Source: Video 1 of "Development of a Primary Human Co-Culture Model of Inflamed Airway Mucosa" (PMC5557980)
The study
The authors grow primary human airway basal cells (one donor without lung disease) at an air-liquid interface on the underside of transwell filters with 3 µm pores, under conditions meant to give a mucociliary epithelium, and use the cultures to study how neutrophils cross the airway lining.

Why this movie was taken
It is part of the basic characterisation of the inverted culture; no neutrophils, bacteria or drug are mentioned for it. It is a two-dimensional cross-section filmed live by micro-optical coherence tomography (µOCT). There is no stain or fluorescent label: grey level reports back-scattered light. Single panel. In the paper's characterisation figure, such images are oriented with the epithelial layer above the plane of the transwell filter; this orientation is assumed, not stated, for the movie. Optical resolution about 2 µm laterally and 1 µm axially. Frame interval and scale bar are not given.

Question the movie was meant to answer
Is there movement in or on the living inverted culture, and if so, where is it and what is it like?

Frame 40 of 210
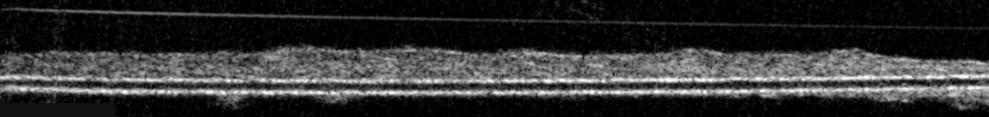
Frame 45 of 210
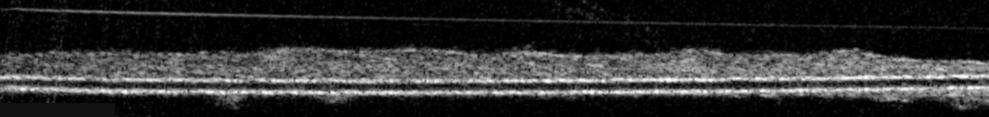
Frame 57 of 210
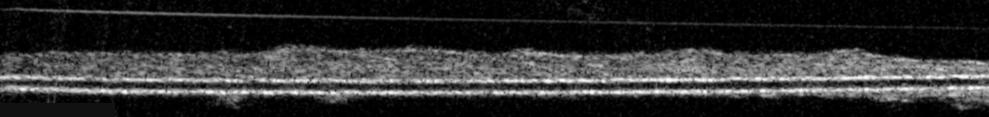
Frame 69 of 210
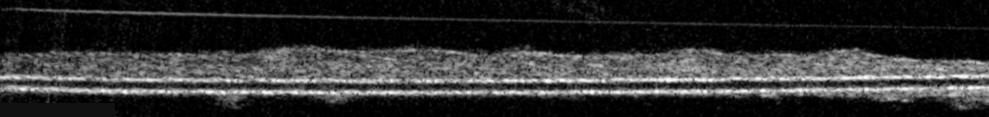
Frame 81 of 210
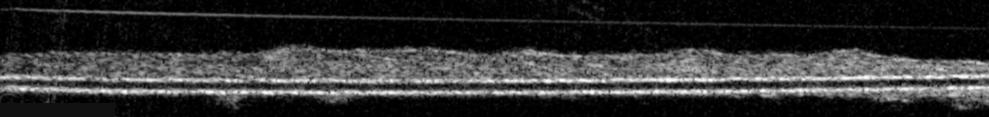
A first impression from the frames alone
One tuft appears to keep phase for about 23 cycles, including through its weak lifts. The lift times in the notes (about 20, 27-28, 37, 45, 53, 61, 69, 77, 86, 102, 110, 127, 135, 143, 151, 159-160, 167-168, 176, 192-193, 200-201, 208-209) all lie within about a frame of one clock of 8.2 frames starting at frame 20. The weak interval around 78-102 does not reset it: lifts at 86, 102 and 110 fall where the earlier clock predicts. Inference: the weak lifts are probably changes in stroke height or in how much of the stroke crosses the imaged plane, not a pause and restart. Biological beats usually carry cycle-to-cycle jitter that accumulates, so such steady phase would be notable. Caveats: later lifts were sought with an eight-frame rhythm in mind, and a faster beat could be aliased.

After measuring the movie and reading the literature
One airway cilia tuft keeps steady time
One tuft of cilia on a cultured human airway lining beat 25 to 26 times on one rhythm without skipping a beat, which is ordinary regular beating that this short movie cannot show to be unusually steady.

Cilia on airway cells beat several times a second, and each patch sets its own pace. The first reader saw one tuft that seemed to stay on a single clock throughout this movie, even when its lifts looked weak. Because those lifts had been sought with an eight-frame rhythm in mind, I measured the tuft without assuming one.

First, what could not be shown. The paper gives no frame rate, the two other movies opened cannot show beating, and nothing here tests a cause. The one comparison that could have made this tuft special went against it: with equal windows on 14 sites, its phase is about as variable as several others, and the tuft at x 870 is steadier.

The rhythm itself is real, in this one tuft. Scattered light above the crest peaks at one beat every 8.19 frames, 214 times above background, with no such peak in the fluid. Automatic peak picking fills 25 of 25 consecutive beats. Phase strays by 0.025 of a cycle, about what noise alone gives a perfect clock (0.023). Accumulating jitter of 5% per beat is excluded in 7 of 8 overlapping boxes; 3% in only 3 of 8. My earlier limit of 3% was too tight.

The supposedly weak stretch, frames 78-102, is not a pause. The other frames predict it at zero lag, and its lower amplitude would arise by chance in 9% of constant-amplitude runs.

It is not the instrument: tufts in the same images beat at 0.102 to 0.161 cycles per frame, and folding on the beat shows a tip rising and collapsing once per cycle. Aliasing is unlikely but open; at 32 or 40 frames per second, typical of an earlier micro-OCT study, this would be 4-5 Hz.

Do tufts differ in steadiness? Six of the 13 other sites exceed the ordinary noise level, but only one, x 667, survives correction for the number of tests, and two cells sharing a window could produce that. The movie cannot say whether height changes come from stroke, plane, speckle or noise.

The paper reports beating and maps where, probably including this tuft, in Fig. 1L; the parts read give no frequency or phase, and Supplemental Figs 2 and 3 add none. Nearly unfailing but slightly noisy periodicity is known in algal flagella, with timing noise of similar order. What remains new is only a rough jitter limit for one human airway tuft: a regular beat, and an ordinary one.

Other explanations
1. Instrument or video periodicity, about 2%. Against: no peak in fluid, membrane or bright line; several frequencies in one image; no repeated frames.
2. Reader bias from expecting eight frames, under 1%: blind spectrum, blind peaks and held-out fit agree.
3. Alias of a faster beat, about 5%. At the 32 or 40 frames/s typical of an earlier paper using this instrument type, 3.9-4.9 Hz; nearest alias about 28-35 Hz, implausible. Frame rate not given, so not excluded.
4. Entrainment by neighbours, about 10%, may coexist. For: x 470 (0.1221) and x 558 (0.1222) share the frequency. Against: their phases wander (0.121, 0.135 cycle). Locking was not tested directly.
5. Pause and restart at 78-102: rejected.
6. A tuft of exceptional precision: about 5%. Against: equal-window comparison and choice of the clearest tuft.

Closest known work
Nearest: PMC7616081 (Wan & Goldstein 2014, opened): Chlamydomonas flagella beat with 'apparently unfailing periodicity' yet noisily, interbeat intervals correlated up to hundreds of beats. Same: beat-by-beat regularity. Differs: single algal flagella, thousands of beats, tracked waveforms; here one human airway tuft, 25-26 beats, scatter only.
Nearest method: PMC3553101 (Liu 2013, opened): micro-OCT of human bronchial cultures, beat frequency from temporal Fourier peak, stroke phases; no phase stability in passages read.
PMC4113993 (opened): Volvox flagella, noise T_eff/frequency 0.002-0.005, by my conversion several percent per beat, the same order as the limit here.
PMC10394421 (opened) and PMC4538602 (opened): beat-frequency maps in airway cultures and by OCT in oviduct; different local frequencies are thus a known kind of result.
PMC3973360, PMC9940908, PMC6197291, PMC8323821, PMC13672628, PMC8827335 (opened): phase slips, phase noise in models, isolated tracheal cilia, collective waves; no single-tuft jitter in human culture in passages read.
Left as new: only a rough jitter limit for one tuft.

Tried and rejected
Against my earlier reading: my first report set the jitter limit at 3% and called 4 of 7 other tufts less steady. That compared a large box here with narrow windows elsewhere. On equal windows this tuft is not distinct, its own residual (0.059) exceeds 92% of perfect-clock runs, and 3% holds in only 3 of 8 boxes. Of the 13 other sites, 6 exceed the 95% noise level (x 126, 306, 356, 470, 641, 667) but only x 667 survives correction for 13 tests (250 runs each, so coarse). Lift height against timing error: no clear link (rho 0.38, p 0.06; against absolute error rho 0.31, p 0.13). Lag-1 correlation -0.75 is low even for a perfect clock (1.8%). Half-movie frequencies 0.1207 and 0.1229 and early-fit 0.1210-0.1212 against 0.1221 overall hint at slight drift within the limits of short windows. Line width is a weak test: 10% jitter gives as narrow a line in about 20% of runs. No duplicate frames. Same-frequency columns below tufts taken as shadowing, not tested.

